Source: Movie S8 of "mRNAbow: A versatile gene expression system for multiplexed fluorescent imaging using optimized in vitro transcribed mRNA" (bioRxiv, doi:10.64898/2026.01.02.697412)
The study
The authors make synthetic messenger RNAs with different caps and modified nucleotides, deliver them to cultured cells, tissue slices and embryos, and test how well and for how long they produce fluorescent proteins and sensors.

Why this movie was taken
It is a functional test in a whole animal. A zebrafish embryo was injected at the one-cell stage with 400 pg of capped (CleanCap M6), 5-methoxyuridine-modified mRNA encoding the calcium sensor GCaMP7f (brighter when calcium rises), then imaged live under anaesthesia at 4 days post fertilization. The methods list pigment-poor Casper fish. There is one panel: a Z projection in which colour encodes depth, from blue (0 µm) through green and yellow to red (205 µm). Colour is therefore not a calcium readout; brightness depends on both calcium and the amount of sensor. The caption gives 26 s between frames; the printed clock runs from 0 to 11 min, which does not match 32 frames at 26 s exactly. Scale bar 100 µm.

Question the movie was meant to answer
At this stage, is sensor fluorescence present, does its brightness change over time, and if so, where?

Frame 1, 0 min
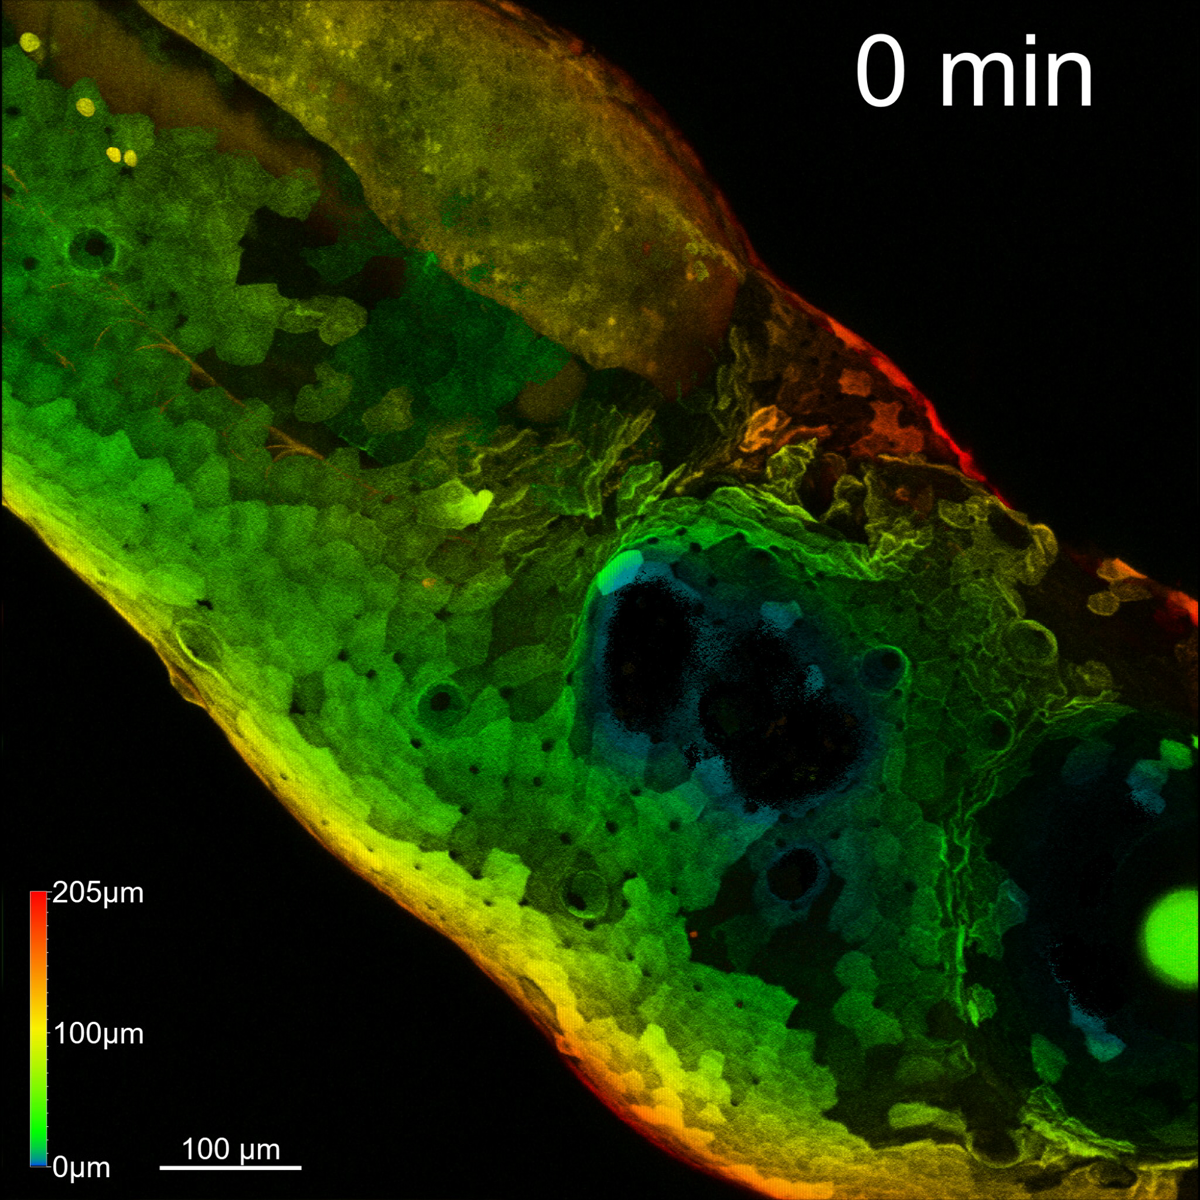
The skin of this 4-day zebrafish carries GCaMP7f, a fused GFP, calmodulin and calmodulin-binding peptide that brightens when calcium binds. The injected mRNA was presumably translated mostly in the early embryo, and its protein shared out as cells divided. The outermost epidermal layer, the periderm, descends from the early enveloping layer, whose cells persist until at least 9 days in other zebrafish (PMC3882266); that probably helps it retain sensor. Resting cells keep cytosolic calcium near 100 nM by pumping it out or into the ER; channel opening or store release can raise it within seconds. One sample every 22–26 s (printed clock versus caption) should catch sustained rises and slow waves, but can miss brief transients.

The head and anterior trunk lie on their side, with the lens at one edge, the ear region in the middle and the granular yolk ventrally, where autofluorescence may contribute. Polygonal epidermal cells tile the flank and head, interrupted by ring-like organs, probably lateral-line neuromasts, and small dark gaps at cell corners, possibly ionocyte openings. A fine, branched, deeper fibre passes beneath the rearmost ring, as a lateral-line nerve would, which fits that reading and suggests some sensor outside the skin. Sensor fluorescence is therefore present at 4 days. Most neighbours are similarly dim, but one cell at the ear's margin and another just behind the ear stand out. These could have high calcium or simply more sensor; only change over time can distinguish them. The black patches over the ear probably reflect skin bulging beyond the imaged stack.

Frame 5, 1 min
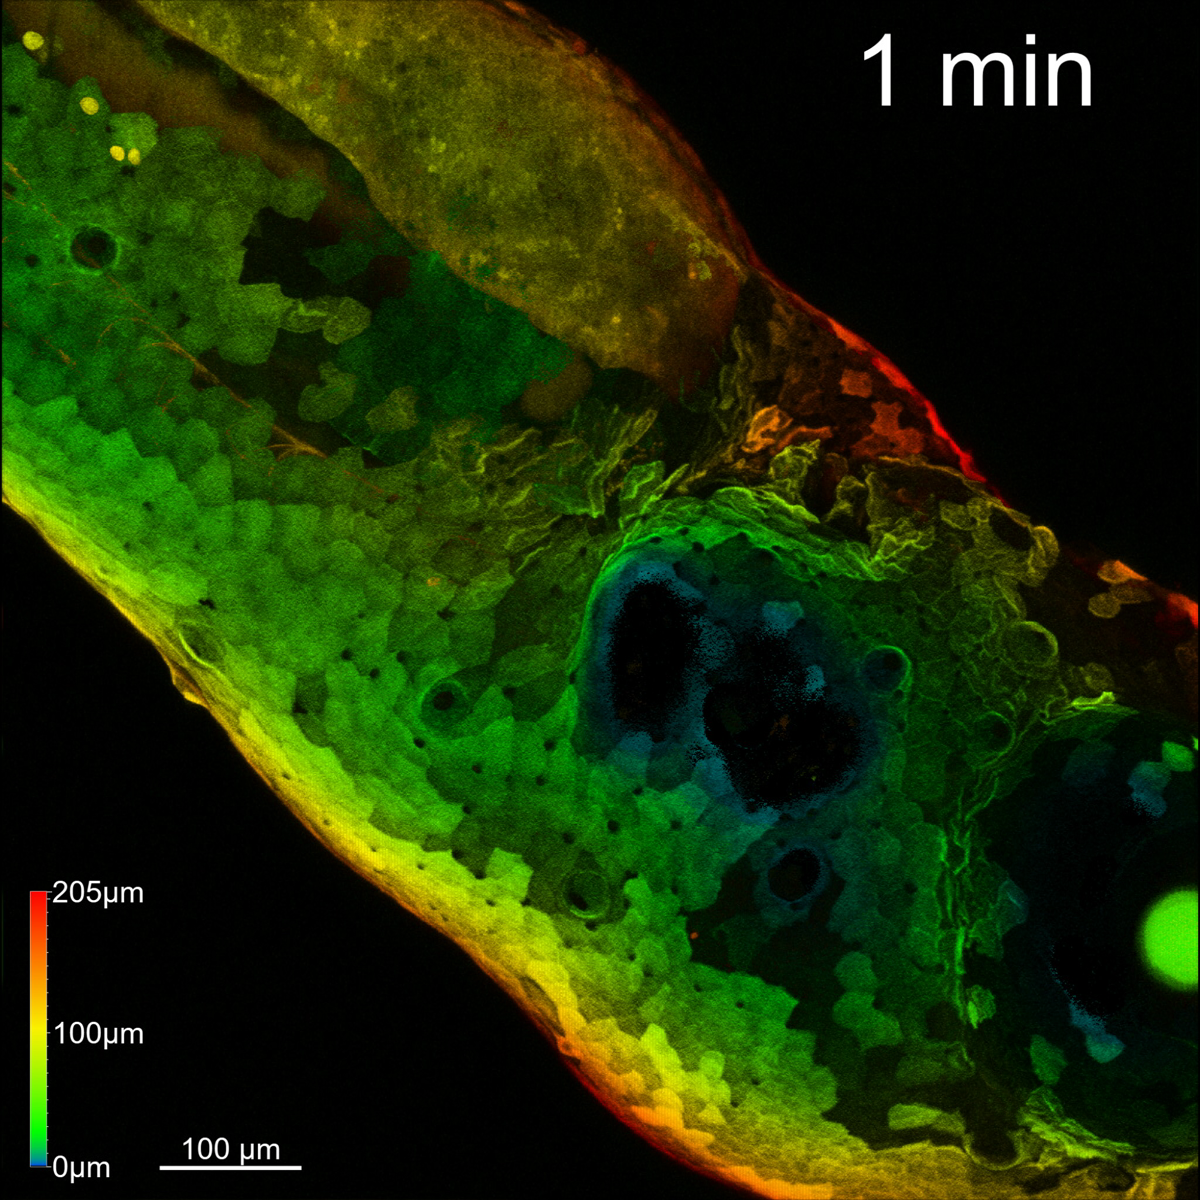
Individual skin cells are ending calcium rises and returning to rest, each on its own schedule. The cell just behind the ear fades first, losing nearly half of its excess signal in one sampling step and most by the next; by now it matches its neighbours. The cell at the ear's margin stays bright for about two more samples, then fades; roughly a third of its excess remains now. This settles the earlier ambiguity: both had raised calcium, not just extra sensor, since protein loss or bleaching would not dim single cells this fast while neighbours hold nearly steady. The skin stays continuous at both sites, which argues against the cells being shed.

GCaMP7f releases calcium within about a second or less, so the tens of seconds of decline mainly report cytosolic calcium, probably being cleared by ER and plasma-membrane pumps. Meanwhile, cells in the folds between ear and eye and along the ear's ventral rim flare for about two samples each. A cell at the eye's rim behaves differently: it builds over several samples and is near its peak now, so entry or release there outpaces pumping for longer. No wave links these sites, suggesting cell-autonomous events, perhaps IP3-driven store release; the trigger is unknown.

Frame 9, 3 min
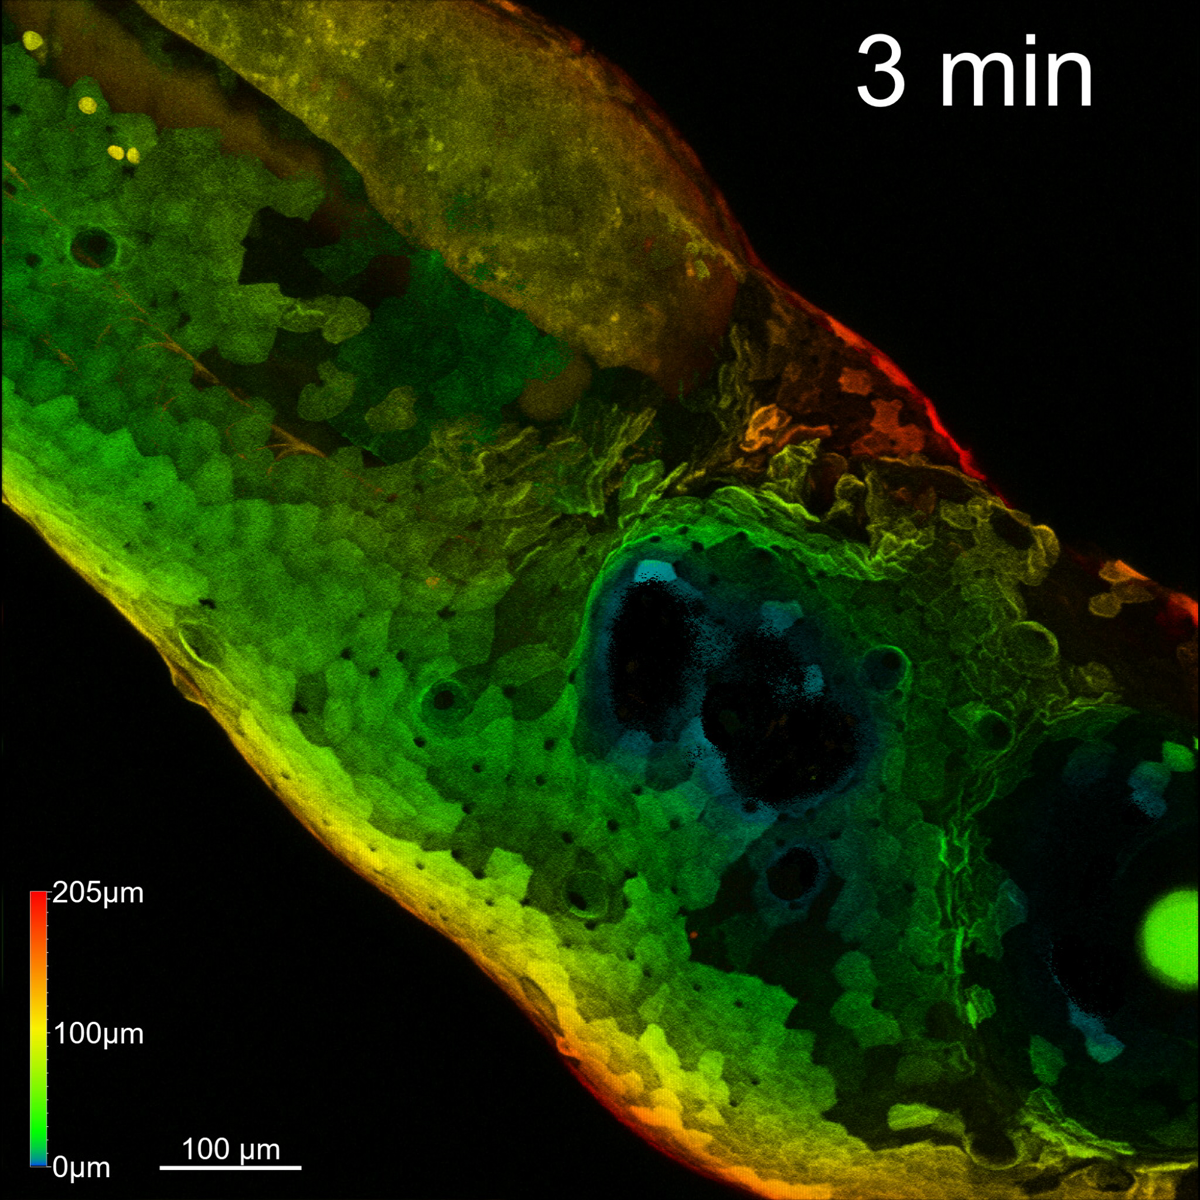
Calcium rises keep starting in new skin cells as old ones end. The cell at the eye's rim loses most of its excess in one sampling step and is at rest by the next. A wedge-shaped cell beside the ring-like organ between eye and ear brightens faintly, peaks a step later and has lost more than half its rise by now. One step before now, the ring-like organ behind the ear brightens for a single sample, mainly along one arc of its rim while its centre stays dark. If it is a neuromast, surrounding skin or support cells are the likelier source than the central hair cells. As the wedge cell declines, a cell on the ear's ventral, tailward margin switches from dim to bright in a single step. It adjoins the margin cell that was bright at the start but has a different outline.

In each case the signal stops at the cell's or organ's border. Epidermal cells are commonly coupled by gap junctions that can pass calcium or IP3, so either too little crosses here to trigger neighbours, or any spread is too weak or brief to catch. The staggered, widely separated events strengthen the case for independent triggering. In mouse skin too, isolated single-cell spikes are the commonest calcium pattern in basal keratinocytes (PMC5919969); what they do here is unknown. Most of the epidermis stays steady, so these cells are exceptions rather than a tissue-wide response.

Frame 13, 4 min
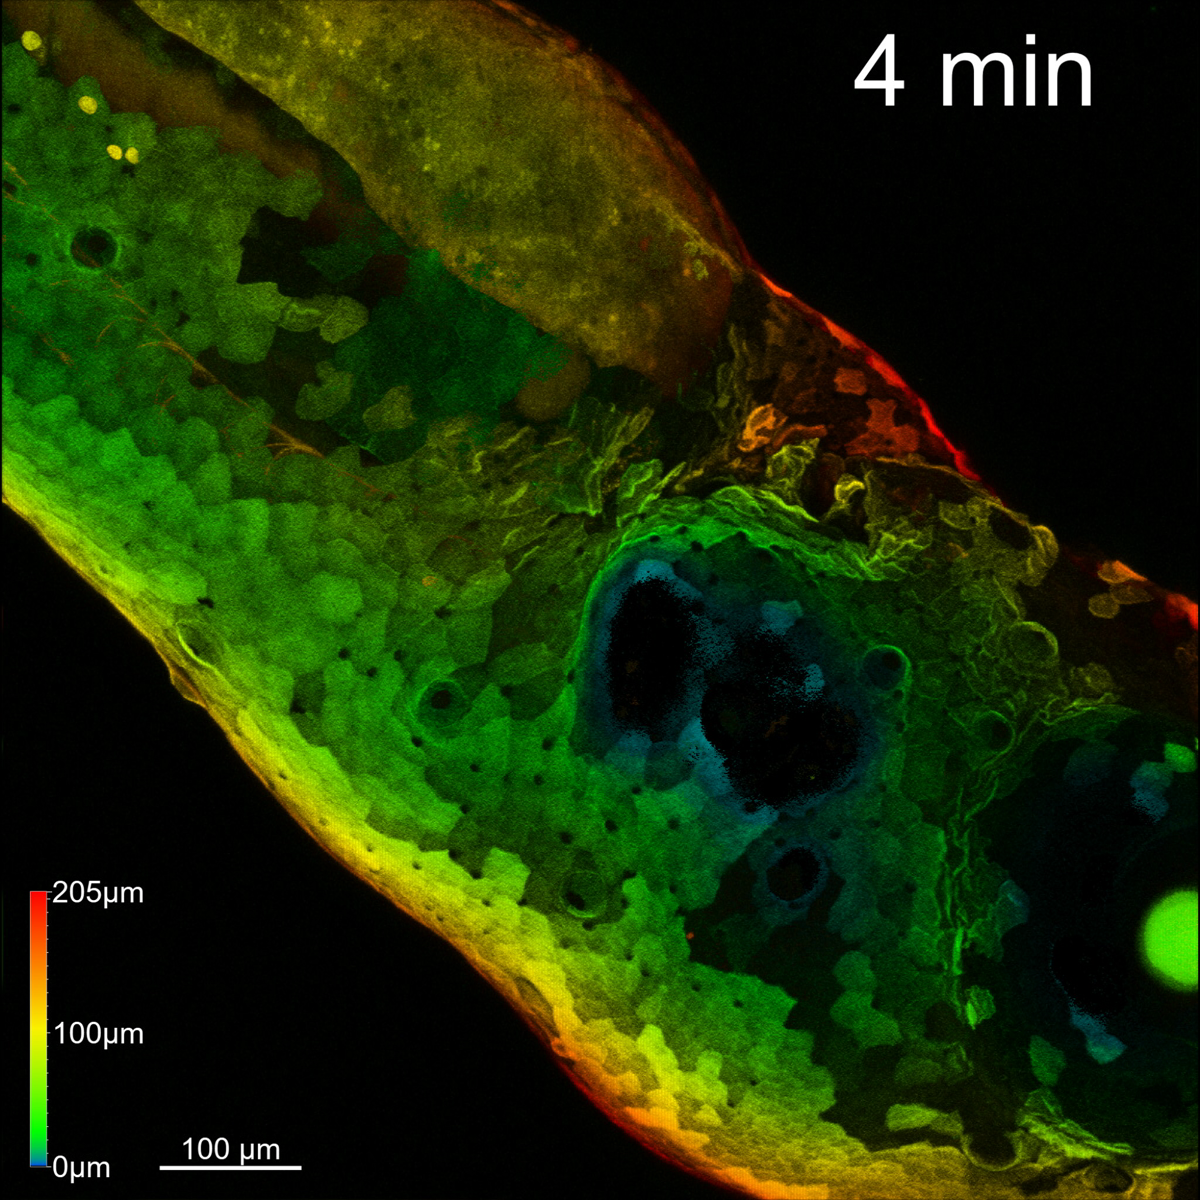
Single skin cells keep taking turns at raising calcium, now on the flank too. The cell at the ear's ventral, tailward margin stays bright for a step or two, then sinks back toward its neighbours. Meanwhile a flank cell behind the ear brightens; one step later a second flank cell, about 80 µm away, switches on. The first has lost roughly three quarters of its rise by now and the second about two thirds, so both remain slightly brighter than their neighbours. The rim of the ring-like organ next to the ear's eye-facing margin flashes for a single sample. In the latest frame a small cell in the folded skin ventral to the ear is bright, as is one at the ventral edge of the body near the front of the yolk, which was at rest a step before.

The second flank cell rises within one sampling step but needs at least two to fade, as expected if calcium enters the cytosol quickly through open channels and slower pumps clear it. The flank pair's closeness in time hints at a shared trigger or weak signalling between them, but the cells between show no obvious rise, so coincidence remains equally plausible.

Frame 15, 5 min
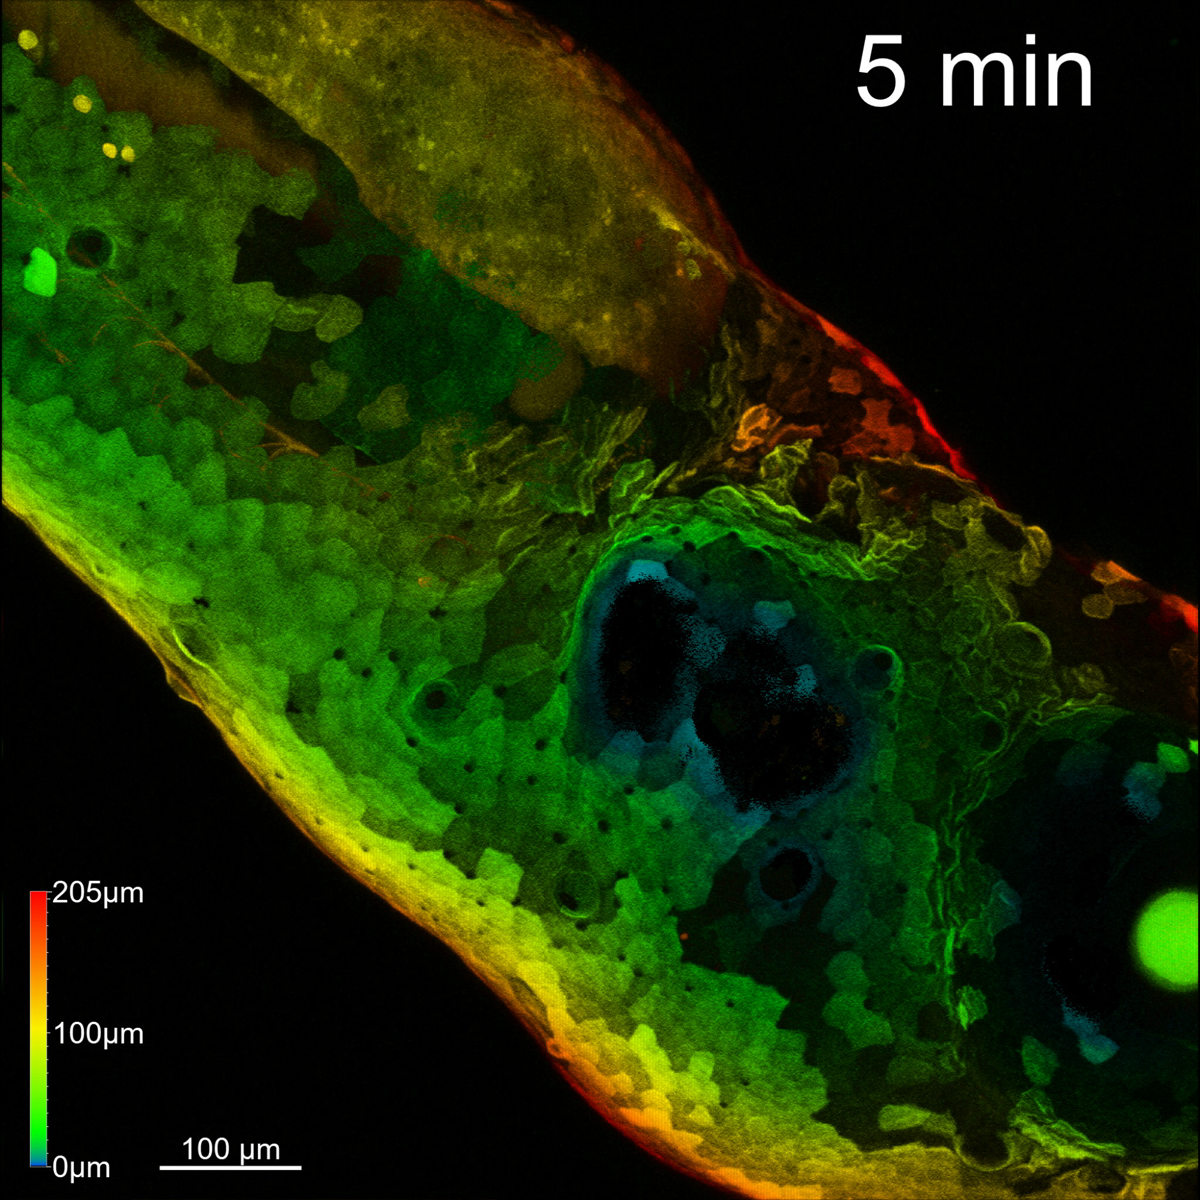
Another skin cell has raised its calcium, this time far back on the trunk flank. It lies about 40 µm from a ring-like organ, probably a neuromast, and goes from barely raised to much brighter than its surroundings within one sampling step. Its whole polygonal outline fills while adjoining cells stay dim, so GCaMP7f again reports a rise confined to one cell. This fits rapid calcium entry or store release, but the frames cannot separate the two. A few earlier events also occurred beside or on such organs; with so many cells silent there, that may be chance.

The cell at the ear's ventral, tailward margin fires again: the same outline returns to its earlier peak, then partly declines. One cell can therefore signal more than once, about two minutes apart, and refill whatever supplies the calcium in between. A different patch on the rim of the organ at the ear's eye-facing margin also brightens for one sample. In the ventral folds closer to the eye a small cell is brightening by now.

Elsewhere, clearance is finishing: the small cell in the folds ventral to the ear and the cell at the belly edge have dimmed, and the second flank cell now nearly blends with its neighbours.

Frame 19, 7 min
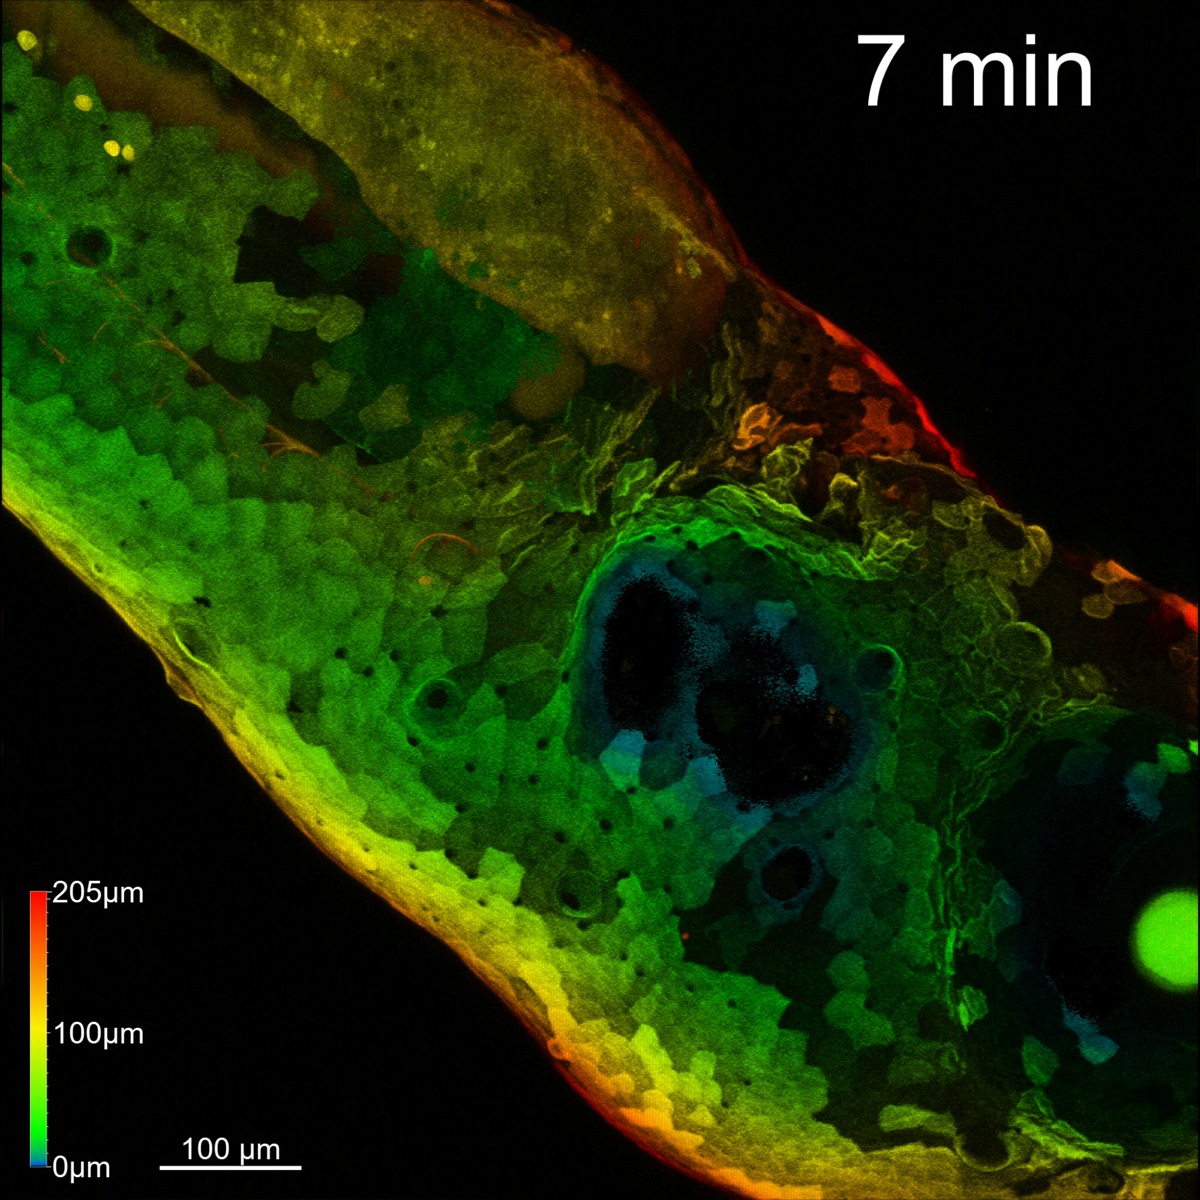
Calcium signalling ends in some skin cells and begins in another, while most of the epidermis stays at rest. The far-back flank cell loses almost half of its excess GCaMP7f signal in one step, most by the next, and blends with its neighbours after a third, leaving the skin continuous. Its rapid rise and slower recovery match the earlier flank event and again fit fast calcium delivery followed by pumping. The cell at the ear's ventral, tailward margin also returns to near baseline. The small cell in the ventral folds closer to the eye peaks and is at rest within two further samples.

Just as the flank cell finishes recovering, a cell at the ear's dorsal, tailward margin switches on. At first only its outer corner, away from the ear, is bright; one step later the whole polygon is. Calcium may be spreading through the cell from one side, or the rise may have begun partway through a stack, after the cell's shallower part had already been scanned. No visible wave connects it with the flank cell.

Beneath the flank skin behind the ear, a thin curved structure becomes gradually clearer. It may be a nerve process or vessel edge. The tissue shifted a few micrometres just as this began, so movement could produce the change without calcium rising.

